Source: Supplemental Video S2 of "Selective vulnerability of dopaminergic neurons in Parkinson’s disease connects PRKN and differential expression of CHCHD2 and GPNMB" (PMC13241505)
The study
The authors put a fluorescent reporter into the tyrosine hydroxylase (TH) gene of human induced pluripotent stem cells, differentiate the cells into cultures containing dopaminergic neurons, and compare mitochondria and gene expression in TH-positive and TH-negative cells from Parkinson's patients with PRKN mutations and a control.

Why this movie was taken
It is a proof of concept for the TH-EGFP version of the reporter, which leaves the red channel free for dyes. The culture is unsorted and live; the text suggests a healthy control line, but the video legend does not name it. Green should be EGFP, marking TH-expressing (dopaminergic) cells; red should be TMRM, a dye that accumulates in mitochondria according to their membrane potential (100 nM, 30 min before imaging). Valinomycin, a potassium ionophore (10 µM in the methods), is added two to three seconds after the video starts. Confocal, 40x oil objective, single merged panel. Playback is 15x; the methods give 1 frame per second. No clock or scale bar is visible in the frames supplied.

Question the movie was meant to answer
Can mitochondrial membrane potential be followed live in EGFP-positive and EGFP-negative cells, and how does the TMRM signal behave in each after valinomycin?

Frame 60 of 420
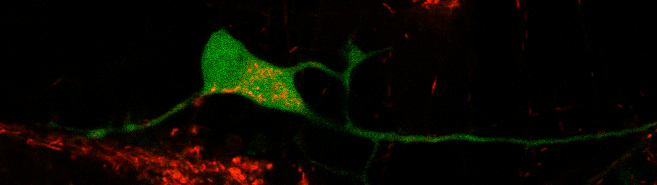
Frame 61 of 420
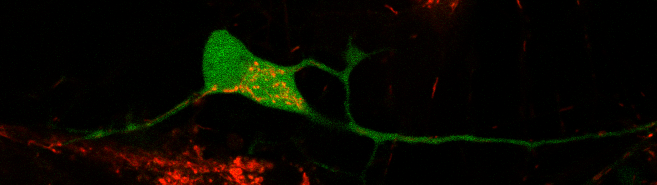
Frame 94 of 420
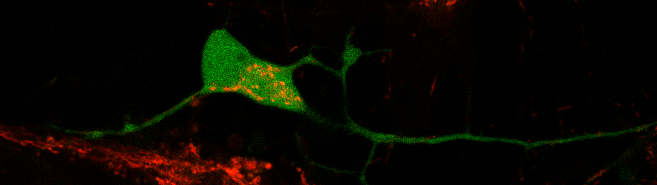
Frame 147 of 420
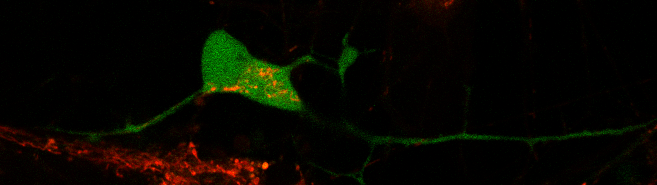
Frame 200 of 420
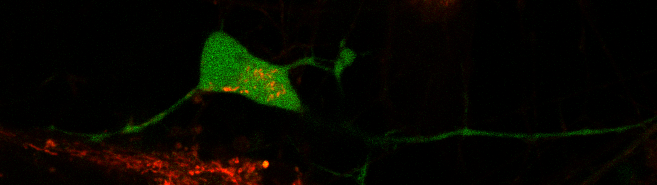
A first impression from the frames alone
The three abrupt section changes are exactly 120 frames apart, so the movie is probably joined from separate recordings. Seen: the tissue view jumps at frames 61 and 301 in these sheets, and the notes record another jump at 181. These divide the file into 60 + 120 + 120 + 120 = 420 frames. Inference: such regular spacing fits one baseline series followed by three two-minute series, perhaps refocused between them, better than random drift or a nudge from liquid addition. Unrecorded gaps would make the drug delay, the order of loss and the step in EGFP-negative signal at 301 less certain in real time. The drug could even have gone in at the 60/61 break. Within-block events (soma collapse about 209-235, network collapse about 244-280) both fall in the third block, so their relative order is safe.

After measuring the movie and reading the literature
Video is probably four recordings joined with pauses
This drug-response video behaves like four recordings of one field joined end to end: at each of three joins the picture jumps and the green protein is briefly brighter, as when scanning restarts, so the delay from drug addition to signal loss cannot be read from the video.

The question is whether this record of neurons losing mitochondrial potential is one continuous observation. Very probably it is not. The decisive test, raw timestamps, could not be run: no original video or metadata was available.

Seen: the picture jumps at 60/61, 180/181 and 300/301, the three largest changes in the red channel (63, 27 and 152 robust SD). Against this, in green the disturbance at frames 81-83 exceeds the 180/181 jump, so jumps alone do not settle it. That disturbance is of another kind: frame 82 has a wavy cell outline, as when the dish moves during one scan.

A second sign does not rest on the jump. GFP pushed by light into a reversible dark state recovers when the light is off (established; PMC4169462), so restarted scanning should begin bright. EGFP over the whole soma does so at 4 of 4 block starts, frames 1, 61, 181 and 301, by 2.6-3.1%; these are the top four of 410 frames, also after eroding the mask. Frame 82 lacks it. Against: the mark is small, comes from one cell, is noisier in sub-regions (nucleus rank 58 at frame 181), and under another baseline frame 301 is inside the null range. TMRM shows no such mark. Control video S1, a single 60-frame series, has no jumps; its bright start decays more slowly and is weak support.

Inferred: four acquisitions of 60+120+120+120 frames with light-off pauses. Why scanning stopped, and whether drug was added in a pause, is untested. Pause length is unknown: image change across the joins equals about 31-40, 10-13 and more than 115 frames of ordinary change, but refocusing inflates these figures.

Consequences: if the drug went in before frame 60, as the legend implies at 15 frames per second, the delay to collapse crosses two joins. Nothing visible happens at frames 30-45. The fall of EGFP-negative red from 62.5 to 53.1 at 300/301 occurs at a join and should not be read as instantaneous loss. The order inside block 3 is not affected: granular TMRM contrast is half lost at frame 214 in the EGFP-positive soma and at 251 in the EGFP-negative network, one cell or region each. That order is already the authors' statement.

The parts of the paper read, six of its seven figures and its supplements do not mention joins. Pausing to add drug or refocus is ordinary practice and nothing improper is implied. The first reader's observation and inference hold, except that frame correlation alone does not single out the three joins. This is a technical caveat, not a biological finding.

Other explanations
(1) One programmed multi-block experiment rather than separate files: about 30% within the best explanation; pixels cannot separate them; unrecorded time remains either way.
(2) One series with hardware autofocus every 120 frames: for, exact spacing and focus steps; against, the start mark at joins matches that of frame 1. A slow autofocus pause could do it, which is still an unrecorded gap. About 5%.
(3) Frames cut out with scanning uninterrupted: predicts jumps without a start mark; 3 of 3 joins have one in the whole-soma measure. About 1-2%, not zero because the mark is only 3% and was measured in one cell.
(4) Liquid addition or knock as cause of all jumps: frame 82 shows a knock, with a distorted scan and no mark. Unlikely as sole cause; addition during the 60/61 pause remains possible and untested.
(5) Compression keyframes: cannot shift the soma 3 px or give lasting focus steps at 300; rejected for that join, not separately tested at 180.

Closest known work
PMC4169462 (opened, passages): GFP fast reversible dark-state phase in time-lapse. Same physics; there a FRAP artefact, here a marker of laser-off time. PMC13241505 (source, opened in part): same movie, joins not mentioned in what was read. PMC9998659 and PMC12594752 (abstracts only): filling gaps in movies and automated image quality control; neither concerns joins in a published video. What is left as new is only a technical note on this one video.

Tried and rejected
TMRM start mark: absent. Start mark in EGFP-negative green: not significant. Small-ROI start marks: noisy, not used for the ranking claim. Detector gain: variance-mean slopes 4.72-5.31 green and 2.17-2.46 red; the last block's green slope is about 12% above the second's, so a small gain or content change is not excluded. A search for drug addition at frames 30-45 (assuming 15 fps): wobble 0.18-0.31, baseline. Row-wobble beside joins: references cross the join. Right-neurite green: inconsistent, leaves the box or plane at joins.

